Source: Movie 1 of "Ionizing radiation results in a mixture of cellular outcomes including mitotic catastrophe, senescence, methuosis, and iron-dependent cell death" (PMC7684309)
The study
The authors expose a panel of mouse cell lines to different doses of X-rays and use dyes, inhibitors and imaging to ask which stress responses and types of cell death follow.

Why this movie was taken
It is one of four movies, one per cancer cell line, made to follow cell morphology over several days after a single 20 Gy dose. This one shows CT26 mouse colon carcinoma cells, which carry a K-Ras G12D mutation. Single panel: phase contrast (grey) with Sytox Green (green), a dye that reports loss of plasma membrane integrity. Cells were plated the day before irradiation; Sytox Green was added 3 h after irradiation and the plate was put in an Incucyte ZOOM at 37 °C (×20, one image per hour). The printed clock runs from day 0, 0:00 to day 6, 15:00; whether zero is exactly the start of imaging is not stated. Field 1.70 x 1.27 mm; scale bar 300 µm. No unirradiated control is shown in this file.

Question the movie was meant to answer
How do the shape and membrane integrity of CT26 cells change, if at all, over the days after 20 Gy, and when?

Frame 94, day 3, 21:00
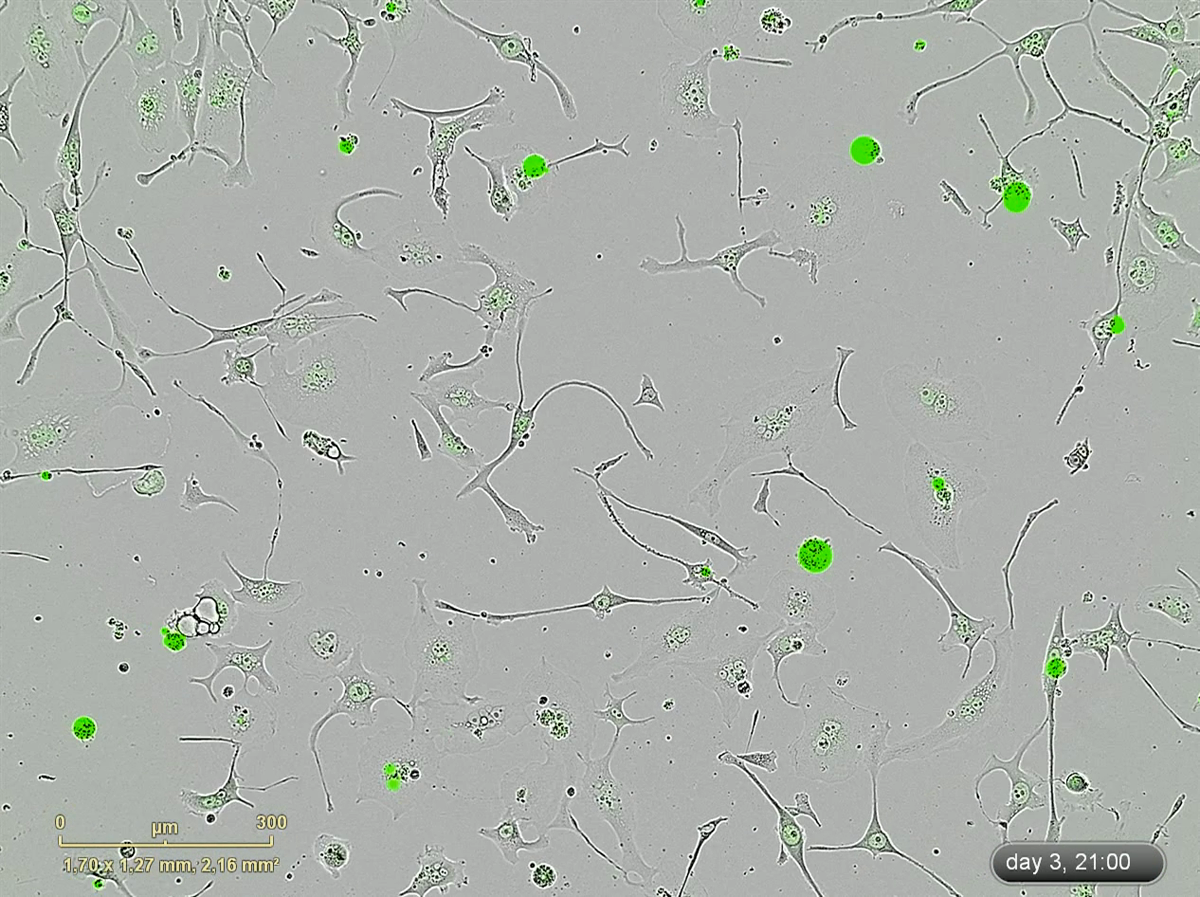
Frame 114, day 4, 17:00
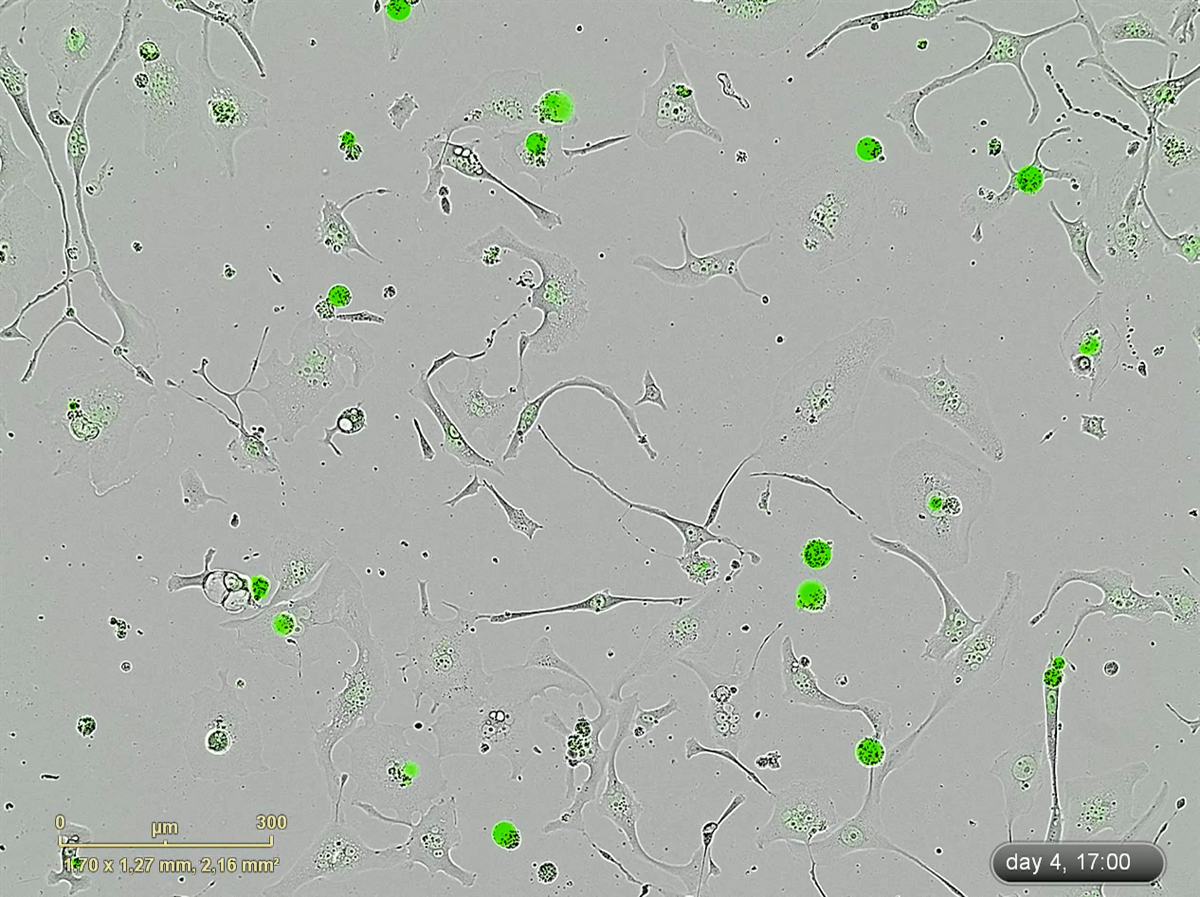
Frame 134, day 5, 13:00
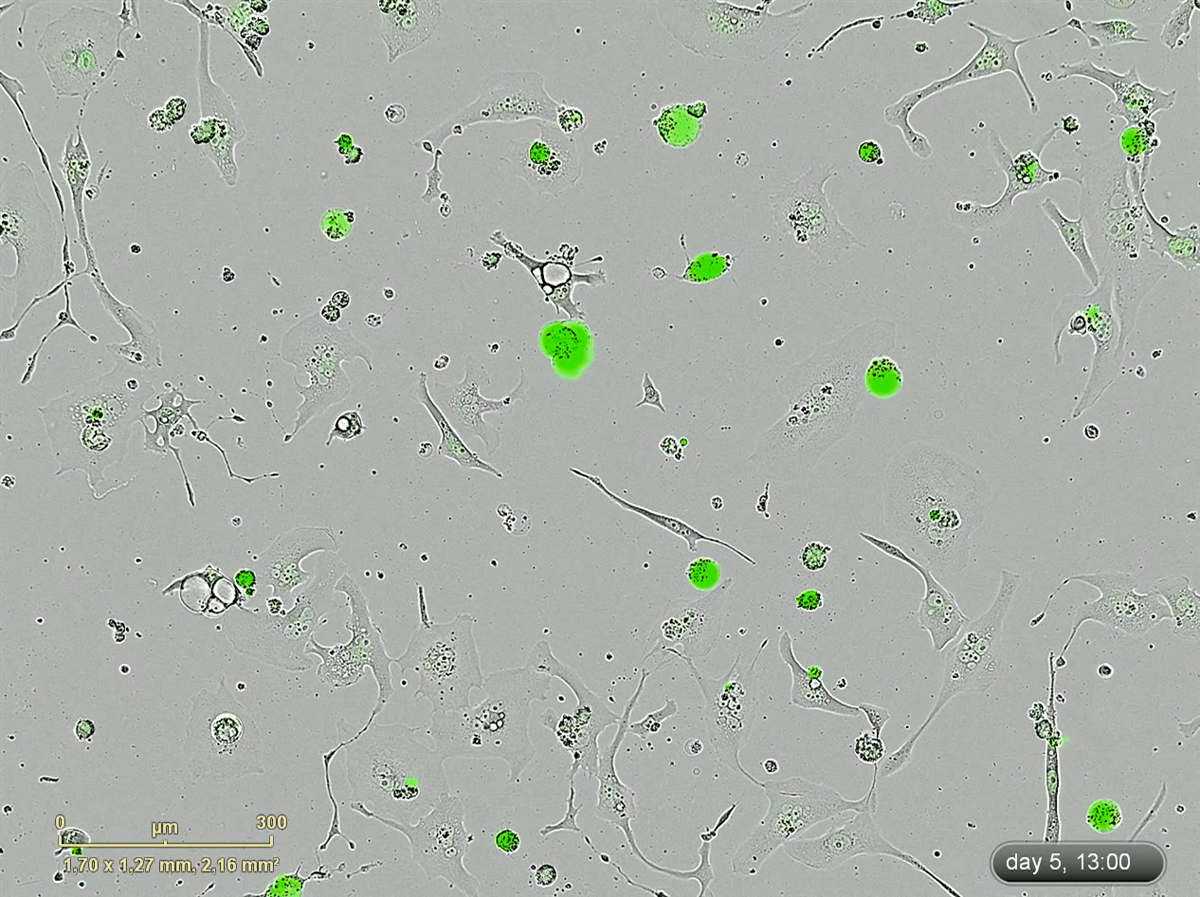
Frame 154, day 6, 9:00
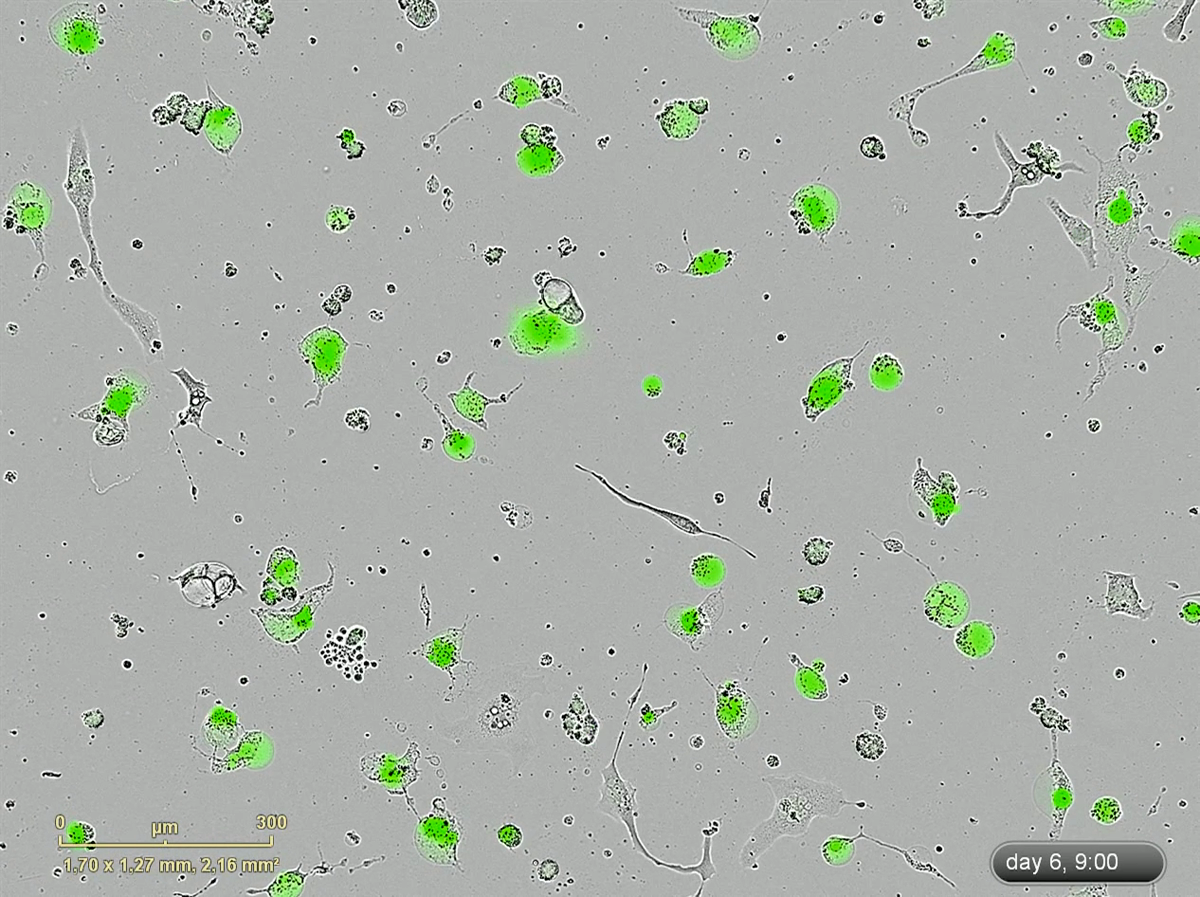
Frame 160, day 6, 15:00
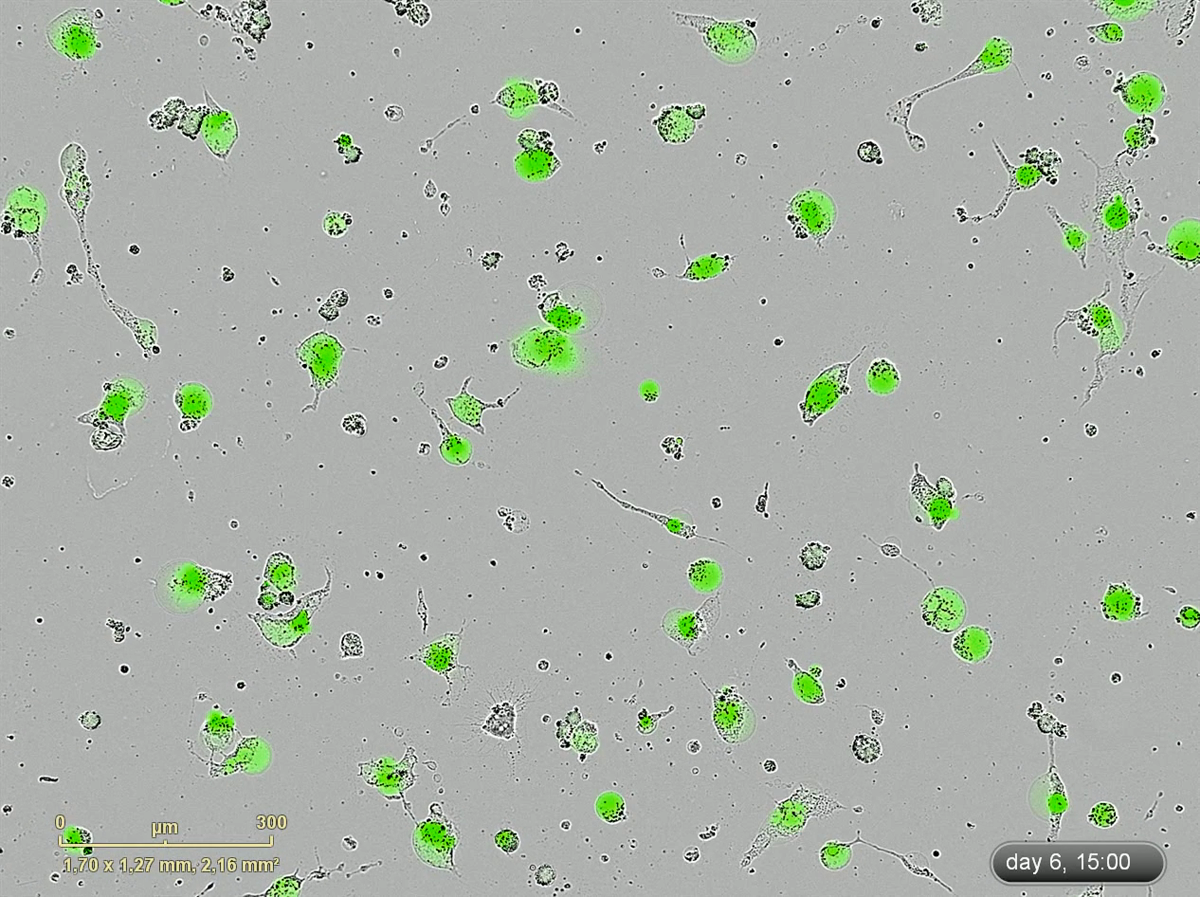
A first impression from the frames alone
Candidate cell-in-cell event: a rounded cell sits on or in a flat cell for about a day, the compartment becomes vacuolated, and the flat cell ruptures first. Seen: at frame 110 a small contracted cell lies here. From frame 114 a rounded, phase-bright-rimmed body without bright Sytox sits over a very flat cell. It stays circular through frame 134. At frame 137 a clear crescent opens around a granular body, and by frames 141-146 there are several large vacuoles. At frame 150 the flat part is Sytox-positive while the vacuolated part still excludes bright dye; by frame 154 both are positive. Inference: this resembles entosis or engulfment of a still-intact cell, with a spacious vacuole and an inner cell that outlasts its host. Entosis and other live-cell engulfment are known in tumour cells; the order of death here (host before the vacuolated partner) would be the less usual part. The alternative is one cell lying on top of another.

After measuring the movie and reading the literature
Rounded cell lodges on neighbour, then spreads again
In one pair of heavily irradiated mouse colon cancer cells, one cell rounded up, stayed on or inside its flat neighbour for about a day while filling with bubbles, spread out again through a gap in that neighbour, and died about five hours after it.

Enclosure of one cell by the other, the heart of the first reader's interpretation, cannot be tested in this single-plane movie, and the one usable proxy speaks mildly against it. What follows describes one pair of cells.

After 20 Gy, many CT26 cells in this field become very flat while others stay spindle-shaped, and some fill with clear vacuoles. At frames 104-110 a spindle cell beside a flat cell pulls in its arms. One hour later it is a bright-haloed sphere over the flat cell's edge, and by frame 112 it lies beside that cell's nucleus. So there were two cells. This matters because in the 71-7 movie a similar picture, a vacuolated mass in a flat rim, grows from a single cell. The sphere stays within the host's outline for 23-24 hours, and large clear vacuoles form inside it; the host shows only small ones. Between frames 135 and 136 a sharp-edged clear gap opens beside it and widens. At frame 140 the sphere becomes angular and spreads in the gap; the host's outer rim then thins to a broken strand. The host turns strongly Sytox-positive at frame 149, the former sphere at 154: bright green pixels go from 0 to 555, and from 0 to 421, in single one-hour steps. The passenger was therefore alive enough to re-spread, about nine hours before the host ruptured, and outlived it by five.

The halo that marks a tall round cell did not lastingly weaken when the cell moved onto the host, and dead rounded cells also sit over flat cells here for long periods. Against that, the day-long stay by the nucleus, a bright ring that thickens late, and the rounded space opening inside an intact rim fit release from an entotic vacuole. I put lodging on top, or in a dent, at about 60% and true cell-in-cell at about 35%. Gap texture was undecided, size too noisy to prove swelling, and no matched reference for the halo was found.

The paper names apoptosis, necrosis and methuosis in these movies and shows stills, but no two-cell interaction. The nearest opened paper saw the inner cell leave in 4 of 13 entotic MCF7 pairs in adherent culture; a review cites 12-18% release and UV-induced entosis, and senescent tumour cells that engulf neighbours are known. What would be left as new is the X-ray setting, the vacuolated passenger and the host dying first. That is one pair, with no complete repeat in sampled frames of three other movies and no unirradiated control. Host-first death may be chance, since both cells were irradiated and many die by day 6. Two-colour cells with confocal stacks would settle enclosure.

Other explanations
(1) Entosis or live-cell engulfment with release, about 35%: for and against as above. (2) One methuotic cell with a flat rim, under 5%: it mimics the picture in 71-7 and Fig. S6d, but here two cells are seen arriving and they become Sytox-positive separately. (3) Corpse engulfment, under 5%: corpses on flat cells are frequent in the field, but this body excludes bright Sytox until 154 and re-spreads at 140. (4) The gap is spontaneous retraction or opening of a failing flat cell, unrelated to the passenger: compatible with the on-top reading. Flat neighbours elsewhere show concave retracting edges, though this host stays Sytox-negative for 13 h after the gap appears. Not excluded. (5) Active breach of the host by the round cell, like transcellular invasion: compatible, with no evidence for active force. (6) Host-first death is chance: both cells were irradiated and many cells die by day 6; with n = 1 this cannot be excluded.

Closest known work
Nearest, opened: PMC5624876, entosis in adherent A431 and MCF7, hourly time-lapse; in 4 of 13 MCF7 pairs the inner cell exited the entotic vacuole. Same: homotypic, adherent, hours-long residence, exit. Different: no irradiation, enclosure supported by EM and confocal; death of the host after exit not seen in the passages read. Left as new, only if enclosure were true: X-ray setting, vacuolation of the passenger, host dying first after release, in 1 pair. Others opened: PMC10907354 (review), cites 12-18% release of internalised cells and UV-induced entosis in MCF7; PMC9632905, chemotherapy-senescent human and mouse tumour cells engulf and break down whole neighbours; PMC5505699, mitotic rounding drives entosis in adherent cells, inner-cell death predominates; PMC8334289, irradiation-induced giant cells, mentions entosis only as a route to polyploidy. Abstract or opening only: PMC3933692, tumour cells cross single endothelial cells; PMC10669708, vacuoles in senescent engulfing cells.

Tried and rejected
Circle fits by Hough and ring score locked onto internal vacuoles or gave unstable radii, so centroids and areas came from the halo mask, itself noisy. The ring-fit peak fell to 178-181 at 137-138, but the halo pixel count did not (303, 273; a check, crescent included), so a halo change at gap opening is undecided. Gap texture versus sheet versus bare plastic could not decide hole versus closed vacuole: the gap box includes bright rim (gap mean 186 at 136, then 175-179; bare 175; gap SD 10-26 against 2-3 for bare). Isolated round objects as halo reference: only 8, mostly smaller, with much lower halo counts (70-148) than this body, so no matched reference exists and the halo argument rests on the cell's own before and after. Weak green in the body (Gb 33-61 at 110-114, about 14-26 at 130-137) falls as the field background falls and was not used. Other vacuolated cells in CT26, 71-7 and MUCC were checked as repeats: dead cells attached to vacuolated cells recur, but not this sequence. The last literature search returned only unrelated papers.

